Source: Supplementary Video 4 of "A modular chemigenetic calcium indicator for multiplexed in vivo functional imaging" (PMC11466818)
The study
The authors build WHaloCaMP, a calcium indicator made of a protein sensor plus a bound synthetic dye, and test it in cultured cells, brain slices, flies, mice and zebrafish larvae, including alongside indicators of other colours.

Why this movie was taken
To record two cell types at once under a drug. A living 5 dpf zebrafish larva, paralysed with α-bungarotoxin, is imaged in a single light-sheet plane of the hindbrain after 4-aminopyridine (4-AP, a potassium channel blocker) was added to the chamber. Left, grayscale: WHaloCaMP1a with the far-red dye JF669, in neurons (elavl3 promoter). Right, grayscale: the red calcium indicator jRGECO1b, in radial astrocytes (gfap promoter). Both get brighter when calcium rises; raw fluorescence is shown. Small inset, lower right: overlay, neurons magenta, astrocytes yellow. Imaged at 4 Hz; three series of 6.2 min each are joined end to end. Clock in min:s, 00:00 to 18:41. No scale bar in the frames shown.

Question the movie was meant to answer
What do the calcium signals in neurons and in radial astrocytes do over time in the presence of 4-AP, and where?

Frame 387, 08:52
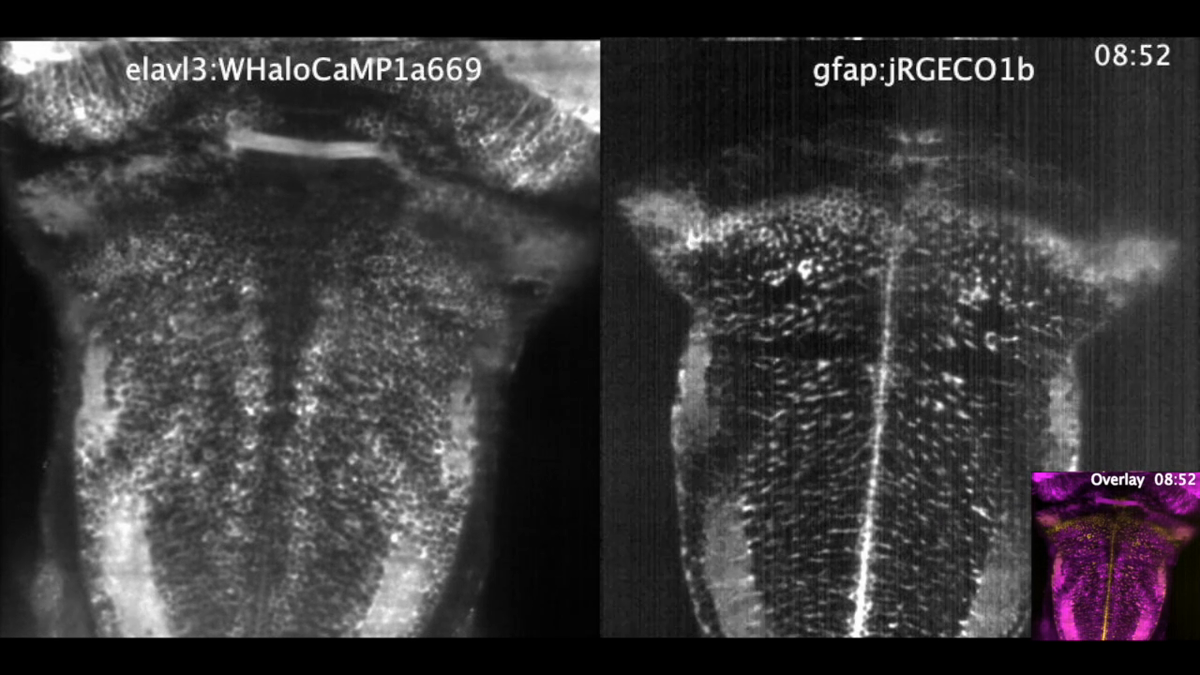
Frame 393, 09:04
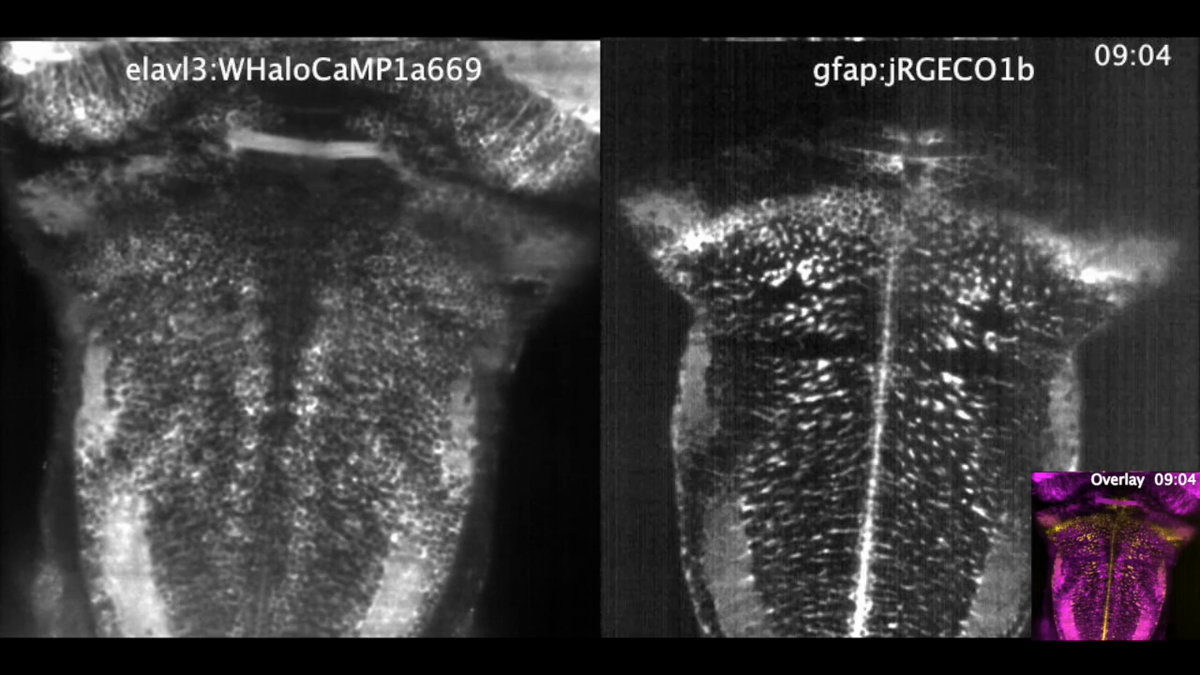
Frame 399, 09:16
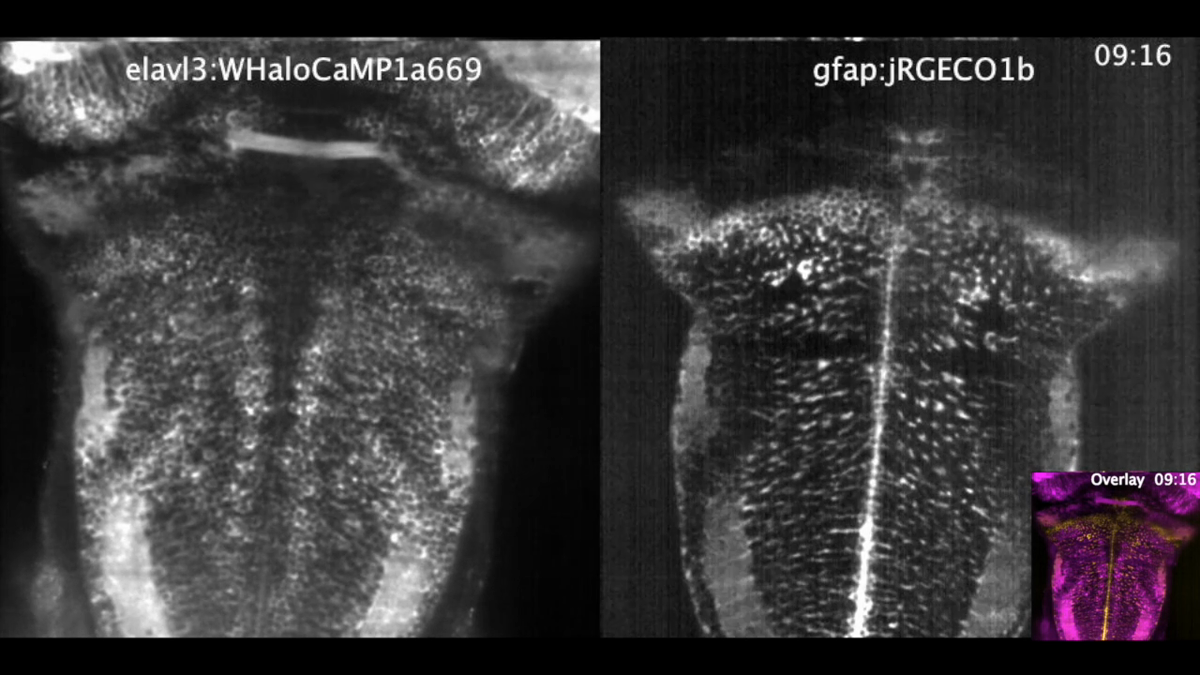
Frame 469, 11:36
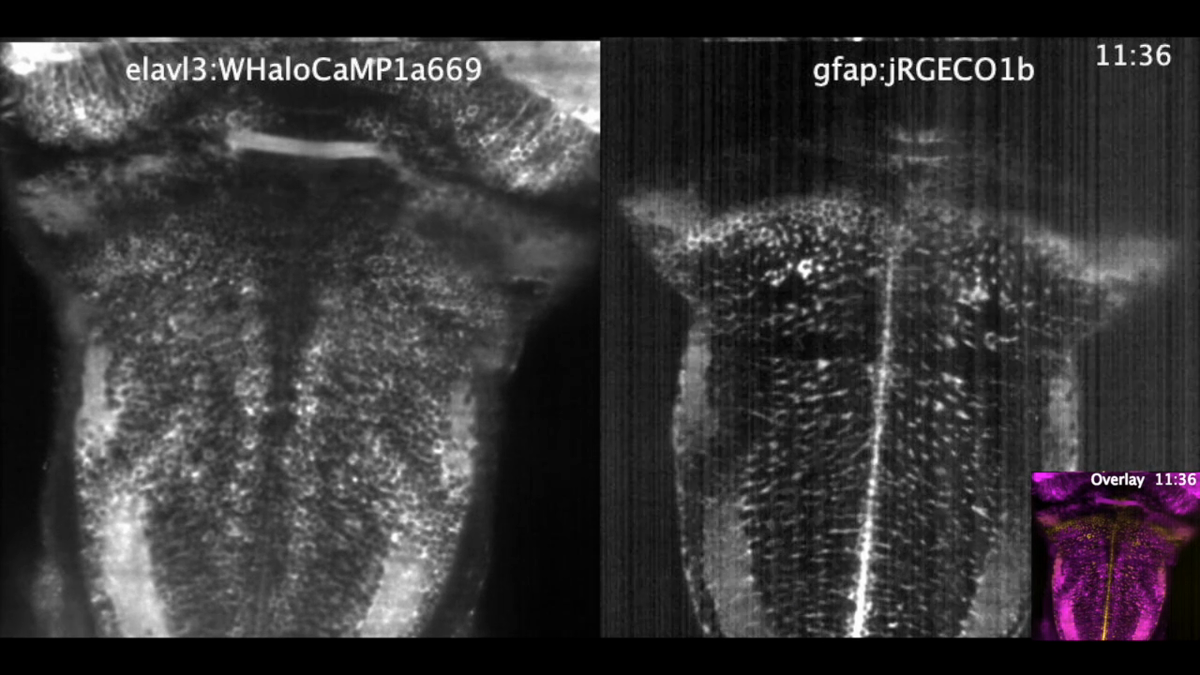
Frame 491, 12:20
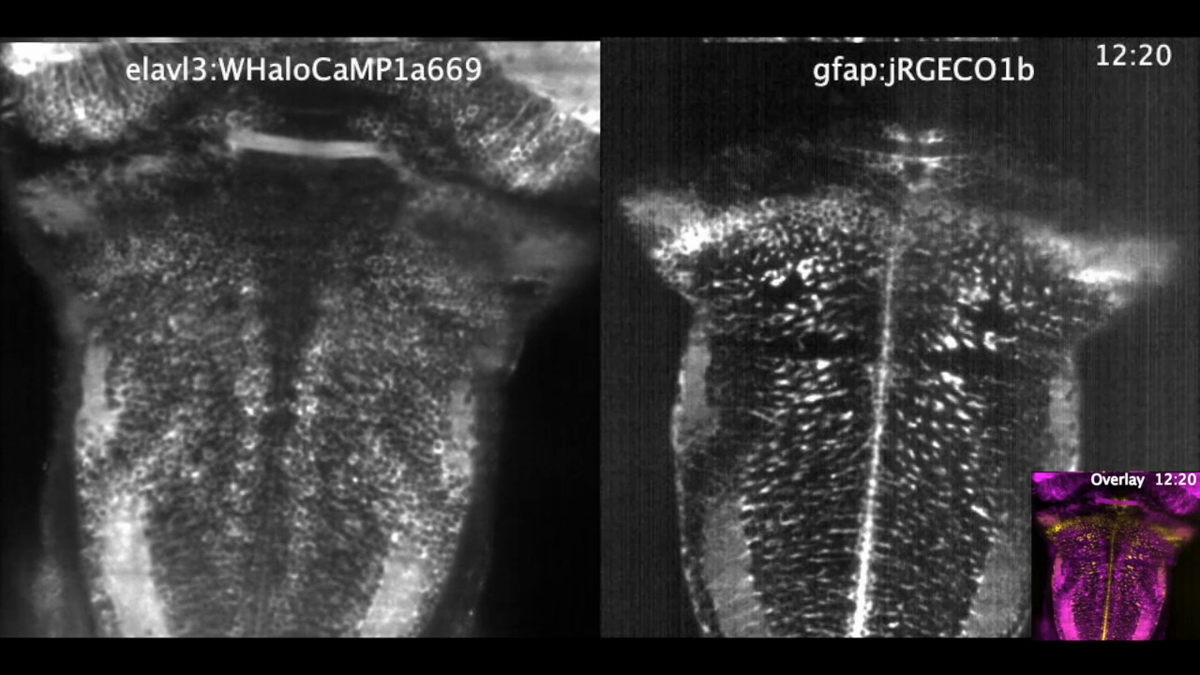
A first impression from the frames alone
Response timing follows the astrocyte compartment, not distance from the midline. Seen in frames: the fine crossing processes lie at the midline, yet they brighten and fade with the outer processes and front corners. They are high at 12:20, 13:04 and 14:52, and already falling at 12:28, 13:16 and 15:04 while the nearby honeycomb or seam is still rising or high. A wave moving from lateral to medial tissue should reach them late. Inference: thin processes have fast entry, release and extrusion, whereas cell bodies and wrapping processes are slow. Alternatively, calcium moves inward along each cell and these crossing processes are distal parts of other cells.

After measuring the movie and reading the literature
Midline glial band often leads its neighbours
In one drugged fish larva, a thin band of glia crossing the midline in front of the hindbrain brightened before the central tissue on both sides in three of six calcium waves, but the signal also moved inward along the band, so position still matters.

Radial astrocytes in the larval hindbrain are thought to keep their cell bodies at the ventricular midline and send processes sideways (established view). The question is whether a fine glial band crossing the midline ahead of the hindbrain follows its compartment or its position.

The test that decides this, following single labelled cells at full rate, cannot be run on this file, and one test that could be run came out against the strong claim. Inside the band, the medial part rises after the lateral arms in 4 of 6 waves. Position therefore matters even within this one structure. The band also starts late relative to the front corners in 3 of 6 waves, and the right honeycomb does not trail it in 3 of 6.

What remains is narrower. At the frames the first reader named, the pattern is as described: the band is high while honeycomb and seam are not, then falls while they are high. Counting onsets, the band leads both honeycomb halves and both strips of fine medial profiles in 3 of 6 waves. It leads the seam in 4 of 6. It both starts with the corners and leads all this medial tissue in only 2 of 6. Drift is negligible. The sudden dimming after 12:28 is probably a join between series (inference).

Within the hindbrain, onset is nearly flat laterally and delayed by 7 to 11 s at the midline in 3 of 5 waves. At matched distance, fine profiles start on average as late as the honeycomb, though they fade earlier. Thin shape alone thus does not set onset.

The account I favour, at about even odds, is the first reader's alternative: calcium appears in processes in neuropil or tract territory and moves in towards cell bodies. The band lies beside a bright neuronal bar that looks like a commissure, but its cells are unidentified. A separate territory with its own drive fits almost as well. Cause and direction within a cell are untested.

The source paper mentions only large astrocyte waves. Its plotted example cells already differ by region, the front-edge cell joining early waves weakly. The undrugged recording gives no comparable waves to time. Process-first, soma-later calcium is known in mouse hippocampal astrocytes and Muller glia, and radial glial waves are known in zebrafish cerebellum at this age. New here is only a regional order in one larva and one plane, with a midline band that sometimes escapes a simple inward sweep.

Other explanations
1. Separate territory (isthmus or front of cerebellum) with its own drive, about 25%. For: a dark gap separates band and honeycomb, and the band's lag to the corners varies from -0.6 to +7.3 s. Against: nothing decisive. Not separable from the best explanation here.

2. Distance-graded inward wave, with the band reached by its own lateral arms, about 15%. For: inward order within the band in 4 of 6; the 516 s wave fits the distance curve. Against: in 728, 768 and 868 s the band leads hindbrain tissue at similar distance from the midline (3 of 6).

3. Pure compartment kinetics, about 5% as sole cause. Against: at 20-80 px from the midline, fine profiles rise as late as the honeycomb (mean 5.2-5.9 s against 5.7 s); inward order inside the band itself. Mixed: left honeycomb trails left fine profiles in 3 of 6 (516, 768, 868 s). For: fine profiles decay earlier (1.9-2.6 s against 4.0 s; band 0.4, seam 7.4 s; a check, but the 728 s decay crosses the likely splice).

4. Artefact (splice, stripes, bleed-through, drift), about 5%. The far-red region behind the band tracks the red signal (r 0.89 at zero lag, about 0.4 grey level): possible slight bleed from red to far-red, which would not create the red timing. The authors' single-laser controls look separated.

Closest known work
Nearest: PMC11089000 (opened). Mouse hippocampal astrocytes; calcium moves from distal processes to soma over seconds and may fade before the soma. Same direction and time scale; different species, cell form and stimulus.

PMC8806189 (opened): mouse Muller glia; global stalk transients delayed relative to lateral processes.

PMC8706707 (opened): gap-junction-dependent calcium waves in larval zebrafish cerebellar radial glia at 5 dpf; no process-to-soma order in the passages read.

PMC6707163 (opened): zebrafish glia strongly synchronised before PTZ seizures; analysis kept to ventricular cells.

PMC12265949 (opened): hindbrain astroglial calcium in futility; no spatial order in the passages read.

PMC10278990 (abstract only): mouse cortex, distal processes first, then somata.

Left as new: only the regional order in one 4-AP larva, and the midline band that leads nearby medial tissue in 3 of 6 waves.

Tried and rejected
- My earlier figure of a band lag near 0 s against the corners was a mean over five waves with per-event lags from -2.7 to +6.2 s, and left out the 868 s wave; replaced by per-event counts.
- Half-decay of the 12:20 wave: runs across the likely splice.
- Pixel timing maps of weak waves: dominated by stripes.
- Pure compartment account: fails the matched-distance onset test and the within-band test.
- Neuronal trigger: the elavl3 bar correlates with the band (r 0.6-0.65, at most 4 s ahead), but changes are under 1 grey level and bleed-through is not excluded.
- The 2019 zebrafish futility paper was not returned by its title, so it is not used.

